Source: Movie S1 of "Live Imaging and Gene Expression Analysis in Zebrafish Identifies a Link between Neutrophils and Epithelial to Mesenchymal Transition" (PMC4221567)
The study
The authors express normal or oncogenic human HRas in scattered epidermal cells of living zebrafish larvae, film these cells and nearby immune cells, and measure gene expression in the HRas-expressing cells.

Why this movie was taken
It is the wild-type HRas (HRasWT) control, to be compared with a matching movie of cells expressing the constitutively active form, HRasV12. It shows epidermal cells in the trunk region of an anaesthetised larva 3.5 days after fertilization. Expression is mosaic, from injected DNA using the krt4 epidermal promoter, so only some cells are labelled. Magenta is RFP-tagged HRasWT; green is GFP-H2B, a histone marker of nuclei. Single panel, confocal fluorescence, with a clock and the label "H-Ras WT" printed on the frames. One frame every 10 min for 4 h (0 to 240 min, 25 frames). No scale bar is visible and the pixel size is not given.

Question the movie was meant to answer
What do the shape, edges and position of epidermal cells expressing wild-type HRas do over four hours?

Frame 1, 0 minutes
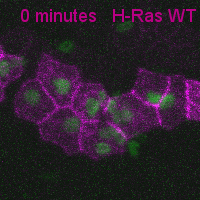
The larval epidermis is a thin sheet of tightly joined keratinocytes: at this age, a superficial layer over a basal one. The krt4 promoter drives expression mainly in the superficial cells, whose junctions seal the body surface [PMC3882266]. Because labelling is mosaic, the dark surroundings are presumably epidermis with little or no label, not gaps; along one side of the patch, very faint RFP-HRasWT outlines suggest weakly expressing neighbours.

HRas is a lipid-anchored switch at the inner face of the plasma membrane. The wild-type protein can hydrolyse GTP and turn itself off, whereas V12 stays largely GTP-bound. This control therefore asks whether extra, still-regulated HRas alone alters cell shape, edges or position.

At the start, the HRasWT cells form a cohesive, flat patch of polygons meeting at mostly straight borders and three-way corners, as expected for a resting epithelium. RFP-HRasWT outlines the cells, with weaker signal across their faces. It is strongest where labelled cells abut, probably because two labelled membranes lie side by side there. Edges facing unlabelled neighbours are fainter but show no obvious long protrusions.

H2B marks rounded interphase nuclei, with no clear mitotic figures. Two bright nuclei flank one shared border, possibly sisters, though one frame cannot show that. Several nuclei crowd or overlap within single outlines, so some may belong to underlying cells; a few outside the patch lack detectable HRas.

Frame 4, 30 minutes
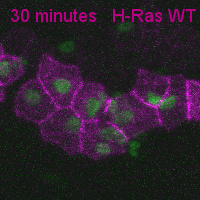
The HRasWT cells are holding their places as a resting epithelium does: over 30 minutes every labelled cell that can be followed keeps the same neighbours, three-way corners and roughly the same outline. Such borders need not be rigid, since cadherin exchanges readily in cultured keratinocytes, but in intact embryonic mouse epidermis junction proteins are far more stable [PMC3747223]. The steady borders here therefore probably reflect stable adhesion with balanced tension, neither of which this movie measures. Edges facing unlabelled neighbours neither advance nor retract beyond small flicker. Some RFP-HRasWT borders look crisper, but a slight focus change could explain this, so it is not evidence of HRas recruitment.

The H2B nuclei stay in interphase, with no division. The two bright nuclei still flank their shared border, but they are beginning to shift: their centres are already about a tenth farther apart, while the border between them stays in place. This is slow repositioning inside two interphase cells, not mitotic separation, and it does not settle whether they are sisters. Just outside the patch, the small, HRas-negative nucleus looks lobed but stays put; whether it is dying, folded or two overlapping nuclei cannot be told.

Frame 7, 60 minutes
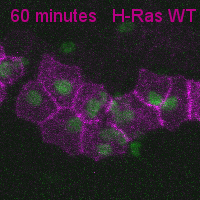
The HRasWT cells remain a quiet, cohesive sheet after an hour: they keep the same neighbours and three-way corners, with no labelled cell rounding up, leaving or squeezing in. The whole patch shifts slightly, but HRas-negative nuclei outside it shift in a similar way, so the larva or skin is probably drifting rather than the cells crawling. Edges facing unlabelled neighbours keep their contours and send out no sustained protrusions. RFP-HRasWT stays concentrated at shared borders, most of which vary in sharpness from frame to frame without a trend.

The clearest change is inside two cells. The two bright H2B nuclei still flank their border, but their centres are now about a sixth farther apart than at the start, without condensation or a change of neighbours. Nuclei are positioned by the cytoskeleton in other cells, so they are probably being moved within unchanged outlines; slow turning of the nuclei could contribute. All nuclei remain in interphase. The small nucleus beside the patch keeps two lobes joined by a shallow dip and does not break into fragments, which gives no support for advancing apoptosis.

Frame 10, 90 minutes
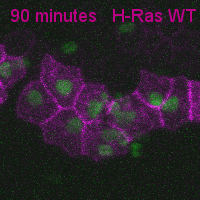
The HRasWT cells still behave as a resting epithelium at 90 minutes: they exchange no neighbours, and none rounds up, divides or leaves. The most telling place is the short border between two three-way corners in the left part of the patch. Cells swapping neighbours would shrink such an edge to a point, yet this one persists, so tension across these junctions is probably balanced. Edges facing unlabelled neighbours waver slightly but do not steadily advance or retract. Most shared borders stay as they were, but the curved border beside the crowded nuclei in the lower middle loses RFP-HRasWT contrast at 90 minutes. No gap opens there, so membrane tilt or focus is likelier than lost adhesion.

Beyond the free edge, very faint RFP-HRasWT outlines continue to form a polygonal network, about as clear as at the start. These are probably weakly expressing cells near the detection limit, which would fit continuous epidermis there rather than a gap.

The two bright nuclei are now about a fifth farther apart than at first, still in interphase. A much fainter nucleus near the centre of the patch has begun to slide relative to the outlines around it, so it probably belongs to an underlying cell. The small HRas-negative nucleus stays two-lobed and in place.

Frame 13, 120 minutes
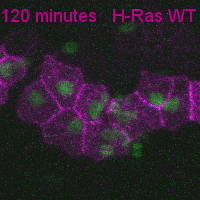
The HRasWT cells complete two hours without exchanging neighbours, dividing or leaving the sheet. The short border in the left part of the patch still separates its two three-way corners, and its small length changes do not exceed frame-to-frame flicker. The central cell's free edge looks a little rounder, but it neither spreads over nor pulls away from the neighbouring epidermis. Slight shifts of the patch are again shared by HRas-negative nuclei, so they do not indicate crawling.

Beneath this steady sheet, the faint nucleus near the centre keeps sliding toward the notch in the patch's free edge, until it lies beside a second faint nucleus. Because the outlines above do not follow, an underlying cell is probably moving or changing shape, though depth is not resolved.

One short border in the middle of the patch stays broad and bright with RFP-HRasWT, sometimes resolving into two lines. The two membranes probably overlap or tilt there, rather than gathering extra HRas. A dim wedge just below it neither widens nor closes; it could be a weakly expressing cell or membrane out of focus, and nothing suggests a growing tear. The curved border beyond the wedge stays weak without opening.

The H2B nuclei remain in interphase, and the two-lobed nucleus beside the patch persists without fragmenting, which makes rapidly progressing apoptosis less likely.

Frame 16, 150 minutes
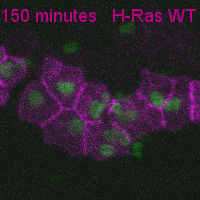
The HRasWT cells remain a settled sheet at 150 minutes, with the same neighbours and no division, rounding or exit. The least certain place is the border between the cell holding the left of the two bright nuclei and its neighbour toward the middle of the patch. Its line was sharp at 130 minutes, weaker at 140 and now looks broad and patchy. Borders in the left part of the patch hold their contrast, so the change is local to this side, where the border below the two nuclei and the curved lower border are also weak. The three-way corner beneath the two nuclei stays in place and no gap opens, so local tilt or focus is likelier than lost adhesion.

Edges facing unlabelled neighbours show no sustained advance or retraction, and the faint RFP-HRasWT network beyond the patch persists at about the same level.

The brightest single nucleus, in a cell bordering the short left-hand junction, has begun to flatten along one side. Its H2B signal stays smooth, without mitotic condensation, so the nucleus is probably turning or being deformed. The two bright paired nuclei are by now about a quarter farther apart than at the start. The two-lobed nucleus outside the patch keeps its shape.

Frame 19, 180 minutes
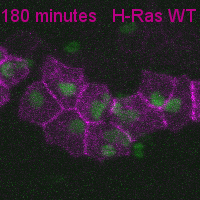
The HRasWT cells keep their junctions and places through three hours, and the border that looked doubtful at 150 minutes is recovering. Beside the left of the two bright nuclei, its RFP-HRasWT line can be followed again at 160 minutes and is clearer at 170 and 180, although the line just below the shared corner looks thin at 180. Return over 10 to 20 minutes, without a gap or a displaced corner, favours tilt or focus over lost adhesion.

In the lower middle of the patch, the curved border beside several crowded nuclei sharpens at 160 minutes after an hour of weak contrast, then fades and partly returns, so there is no evidence of HRas build-up. Its bow may reflect the cell bulging around those nuclei. The dim wedge nearby persists without opening, and free edges neither spread nor retract. The slight shift of the patch is shared by HRas-negative nuclei.

The brightest single nucleus continues to flatten on one side, now with a straight edge and a smaller profile, while other isolated nuclei do not flatten in this way. A sustained change in one nucleus suggests local turning or squeezing rather than a general focus shift. No nucleus enters mitosis, and the nucleus beside the patch remains two-lobed without fragmenting.

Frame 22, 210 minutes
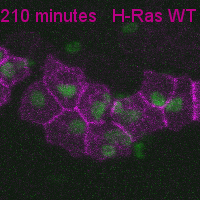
The HRasWT cells remain a resting sheet at three and a half hours, again without neighbour exchange, division, rounding or exit. The short border in the left part of the patch still joins two separate three-way corners, so no neighbour swap is under way there. The border beside the left bright nucleus is distinct, and its continuation below the shared corner can be traced again, further supporting focus or tilt over lost adhesion at 150 minutes. Free edges neither advance nor retract.

The brightest single nucleus completes a progressive flattening: it has become a blunt wedge, its flat side has moved inward and its outline covers about a fifth less area than at the start. Its H2B brightens only slightly and shows no mitotic condensation, so the nucleus has probably turned or been squeezed inside its cell. The two paired bright nuclei are now nearly a third farther apart than at first, with their border still between them.

The faint RFP-HRasWT arc in the central cell borders a dimmer area that coincides with its H2B nucleus. It is probably signal around the nucleus, from cytoplasm, internal membranes or the cell surface curving over it, rather than a new structure. The two-lobed nucleus beside the patch persists without fragmenting.

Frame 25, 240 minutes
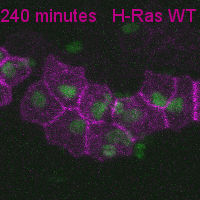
The HRasWT cells end the four hours as the cohesive sheet they began as, with no neighbour exchange, division, rounding or exit seen. The short border in the left part of the patch still separates two three-way corners. Free edges neither advance nor retract beyond a few percent of a cell width, and HRas-negative nuclei largely share the slow shift of the patch, so it is not crawling.

The movement that did occur was nuclear. The two bright nuclei finish about a third farther apart than they began, with their border still between them, and the brightest single nucleus remains a blunt wedge without mitotic condensation. Quiet outlines therefore do not mean still contents: nuclei are probably repositioned and reshaped by the cytoskeleton or by pressure from neighbouring or deeper cells.

RFP-HRasWT remains dimmer over the central cell's nucleus than around it, so the arc at 210 minutes was probably part of this lasting pattern. The bright border on that cell's far side shows no lasting change in width or strength, and the dim wedge below it never opens. The two-lobed nucleus outside has not fragmented.

Extra wild-type HRas does not visibly disturb this patch, probably because GTPase-activating proteins still switch much of it off. RFP reports where HRas is, not its GTP state, so that remains an inference.

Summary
The trunk epidermis is a sheet of joined keratinocytes that must stay sealed. krt4-driven RFP-HRasWT marks a mosaic patch of it, probably superficial cells [PMC3882266]. HRas sits mainly at the plasma membrane, so it outlines the cells, and it looks strongest where two labelled cells abut, probably because two membranes add their signal. At 0 minutes the cells form flat polygons with three-way corners, and the same arrangement can be followed through 60, 120, 180 and 240 minutes. No cell swaps neighbours, divides, rounds up or leaves. One border weakens at 140–150 minutes and recovers over the next 10–20; a curved one is weak from 90 to 150 and then partly recovers. Neither opens a gap, which favours focus or tilt over lost adhesion. The patch shifts gradually, but HRas-negative nuclei largely shift with it, so the larva or skin drifted rather than the cells crawling. Nuclei are less still than outlines: two bright neighbours move about a third farther apart, one nucleus flattens from about 130 minutes, and a faint, probably deeper nucleus slides beneath the patch. All stay in interphase. Adhesion and tension are probably balanced, with GTPase-activating proteins restraining the extra HRas, though neither was measured.

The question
Over four hours, HRasWT cells keep their polygonal shapes, smooth or gently wavering edges and relative positions. The 0 and 240 minute frames show this best, since the same neighbours and corners can be matched; after allowing for drift, the labelled area overlaps its starting shape by about 93%, and free edges move by less than about 5% of a cell width. In the companion V12 movie the same overlap falls below half as cells extend long processes and change places, so changes of that kind would have been seen here. The movie answers clearly at the scale of whole cells in this patch. It answers only partly for fine behaviour: noise, focus changes and 10-minute intervals could hide thin or brief protrusions, and a single view cannot exclude movement in depth. One patch in one larva, without HRas-free cells to compare, cannot establish how general this is.

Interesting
1. Several nuclei share single HRas outlines, especially in the middle and lower middle of the patch. One faint nucleus slides toward the free-edge notch, mostly between 50 and 130 minutes, while the outlines stay put. This favours underlying cells for at least some of the crowding; others may be multinucleate. Z-stacks with a membrane marker and p63 staining for basal cells would separate these.

2. Two bright nuclei on either side of one border move slowly apart, fastest in the first 50 minutes, by about a third of their initial spacing. They could be sisters recentring after a recent division, or be moved by the cytoskeleton for another reason. The separation is measured, sisterhood a guess. Earlier filming or photoconverting single cells would test ancestry; microtubule disruption would test what moves them.

3. The brightest single nucleus changes from rounded to a blunt wedge between about 130 and 210 minutes and stays so, with about a fifth less area. Because other isolated nuclei keep their shapes, a general focus change is unlikely; turning or local squeezing is likelier. By contrast, a small HRas-negative nucleus beside the patch stays two-lobed throughout, without fragmenting or moving relative to its neighbours, which argues against rapid death or a crawling leukocyte. Faster z-stacks with an actin marker, a caspase-3 reporter and a leukocyte marker would help decide.

